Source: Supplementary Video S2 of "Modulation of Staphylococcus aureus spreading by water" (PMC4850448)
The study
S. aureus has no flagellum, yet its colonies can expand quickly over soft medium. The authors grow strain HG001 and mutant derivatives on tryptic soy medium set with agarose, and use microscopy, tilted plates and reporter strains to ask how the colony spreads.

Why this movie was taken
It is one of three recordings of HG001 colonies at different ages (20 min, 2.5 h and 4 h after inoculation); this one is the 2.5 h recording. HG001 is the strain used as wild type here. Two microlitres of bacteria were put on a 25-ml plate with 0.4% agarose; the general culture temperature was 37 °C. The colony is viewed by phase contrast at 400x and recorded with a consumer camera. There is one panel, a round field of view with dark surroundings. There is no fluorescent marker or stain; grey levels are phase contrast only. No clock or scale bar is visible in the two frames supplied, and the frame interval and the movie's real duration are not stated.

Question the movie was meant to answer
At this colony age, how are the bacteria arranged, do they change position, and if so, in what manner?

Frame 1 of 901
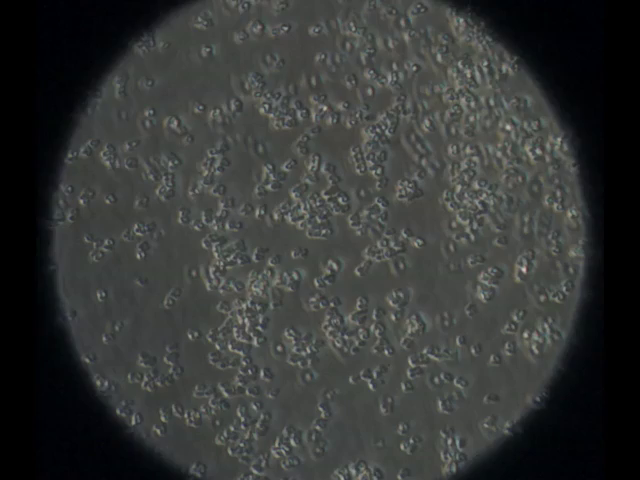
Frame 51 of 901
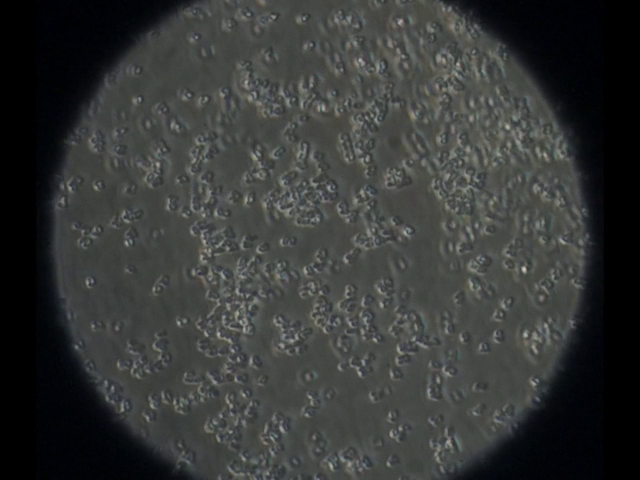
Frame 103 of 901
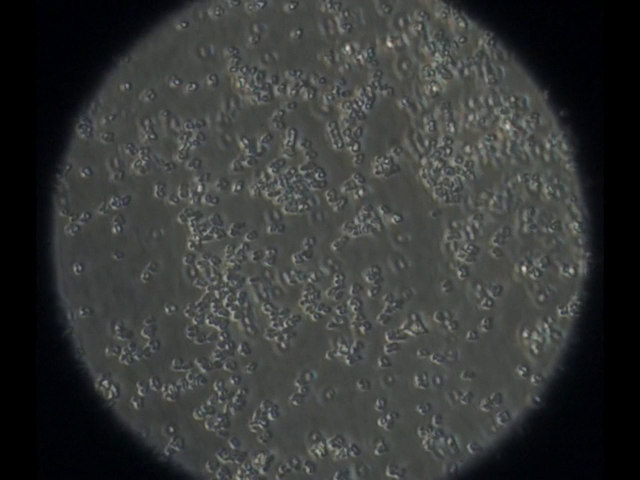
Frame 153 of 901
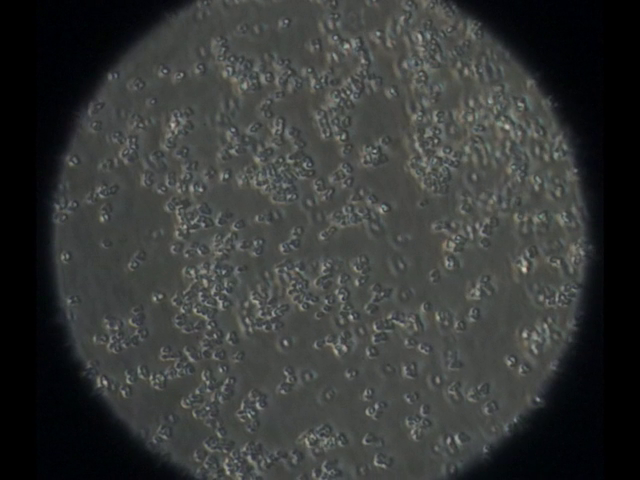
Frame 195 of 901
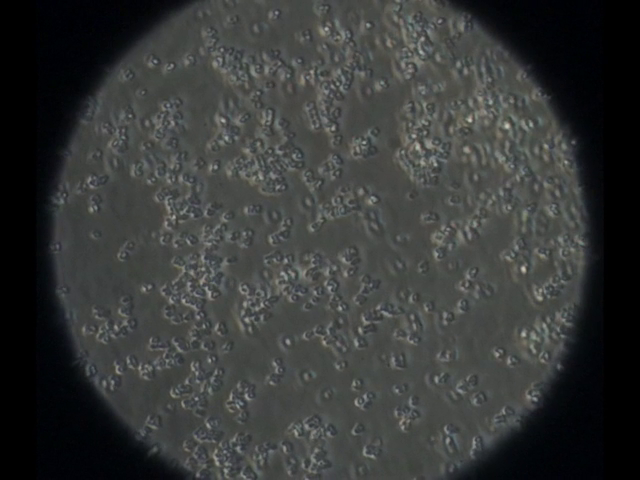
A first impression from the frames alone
The drifting cocci behave like a cohesive skin rather than free particles in liquid. Frames: the sharp cells travel some 40 cell widths while clumps and isolated pairs keep their mutual spacing. The earlier measurement put residual straying at about an eighth of a cell width per 100 frames. Established: free 1 µm spheres in thin liquid jiggle, and a clean air-liquid interface stops vertical motion but not lateral Brownian motion. An interface alone is therefore probably not enough, unless the recording is much briefer than it looks. Inference: the cells may be embedded in or linked by a viscous or elastic surface film (secreted peptide, protein, DNA or polysaccharide). The colony at this age would then move as a raft rather than as suspended cells. The frame rate is unknown, so the strength of the suppression cannot be stated.

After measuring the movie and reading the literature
Drifting staph cells barely jiggle or turn
In one movie of a young Staphylococcus aureus colony, most tracked floating cells drift together while jiggling much less than free cells in water should, which fits a viscous surface layer, but neither that layer nor its origin was tested.

S. aureus cannot swim, and the source paper says its young colonies spread because cells float and drift in water. The claim is that the drifters are quieter than free particles and may form a surface skin. The decisive tests, beads on the same liquid, a stated frame rate and film or mutant comparisons, could not be run, so only the quietness is seen; its cause is untested.

Of 164 well-tracked features, 134 travel over 15 px per 100 frames and 30 stay put, so this is flow, not stage drift. A more inclusive set has intermediate speeds too, 19 of 106 in one window. Among 497 drifting object-windows about 447 have MSD below 1.39 px2 at 20 frames, where a free sphere in water would show about 10 (expectation inferred). The 375 best-tracked stray about 0.7 px rms per 100 frames, small objects included, and barely turn. Neighbours about 26 px apart keep spacing to a similar degree. The tracker recovers known motion, and overlays on the real background put translation just above the tracking floor and rotation at it. Image shading may understate rotation.

Several results limit this. The inclusive set moves five times more at 100 frames than the best-tracked one and there overlaps the freest cells of the 20-minute movie. Most 20-minute cells are simply stuck; only about a tenth wander. The 4-hour movie is too crowded for a clean test. So the effect is shown in one movie and its repeat is not established.

With the S1 reticle (2.5 um per division assumed) and normal playback, diffusion is some 20 to 60 times below a 1 um sphere, perhaps 7 to 30 after allowing for groups. The Sony NEX-5N makes a much briefer recording implausible, and the drift of about 3 um/s is near the quoted spreading speed.

A viscous surface layer is the best single reading, about 50%. Fig 5 shows cells as a sheet over a gap. The field shears steadily, so it is not rigid, and elasticity is not shown. Cell-free LB forms a viscoelastic surface layer, so the medium could supply it. Adhesion and contact-line drag remain open.

The paper reports common drift but no jitter measurement or film. The nearest result is film-suppressed tracer motion for P. aeruginosa at an oil-water surface; S. aureus films have been measured at oil-water. What is left as new is reduced motion of the cells in one S. aureus spreading colony.

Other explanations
1. Film of medium peptides or proteins rather than of bacterial make (about half of the 50% above; untested). For: cell-free LB forms a viscoelastic surface layer (PMC3823922).
2. Cells joined by adhesion or capillary attraction (20%). For: many objects are clumps; correlated residuals in some windows. Against: smallest objects (224 of 375) are as quiet; attraction alone should leave rotation.
3. Contact-line drag or wall drag in thin liquid (18%). Usually severalfold (general knowledge), which could account for much of the low end of the 7-30 range. The freest S1 cells are themselves ~5-fold below free water.
4. Viscous colony liquid throughout (8%). Wobble of lower cells argues against, weakly.
5. Recording much briefer than playback (3%). Sony NEX-5N records at no more than about 60 frames/s (general knowledge); normal playback gives ~3 um/s drift, or ~190 um/min, near the ~100 um/min the paper quotes for spreading.
6. Stage drift or tracking failure (1%). Against: checks.

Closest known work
Nearest: PMC5736630 (opened): 1 um tracers at a P. aeruginosa-laden hexadecane-water interface become nearly immobile as an elastic film forms, even without flagella. Same signature; different species, oil interface, added beads. Left as new: reduced motion of the cells themselves in one S. aureus spreading colony.
PMC3823922 (opened): air-liquid rheology of E. coli, P. fluorescens, B. subtilis; cell-free LB alone is viscoelastic. No S. aureus, no cell tracking.
PMC10834029 (opened): S. aureus and P. aeruginosa films at hexadecane-water, viscoelastic. Oil interface, not a colony.
PMC4683532 (opened): S. aureus sliding, all cells moving the same way on a wave of fluid; slime-held comet heads. Same drift; no jitter analysis.
PMC5056675 (opened): cell-surface phenol-soluble modulins and spreading; no film mechanics.
PMC7026375 (opened): heme and spreading; nothing on films in passages returned.
PMC5501909 (not opened; search result): motility review.

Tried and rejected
Fixed templates alone (450 of 740 objects survive, favouring quiet ones), so refreshed templates were added (622 of 740). Whole-object segmentation merged cells. First synthetic run returned nothing; first overlay was faulty and rebuilt with real drifters as templates. Rigid raft rejected by steady shear. Area change is small in four of five windows, but window 3 shows divergence of -0.013 per 100 frames. S3 edge rejected as an independent test: too few pairs. Pseudo-relief shading may bias rotation low and the synthetic tests rotate shading with the cell, so rotation is supporting only.

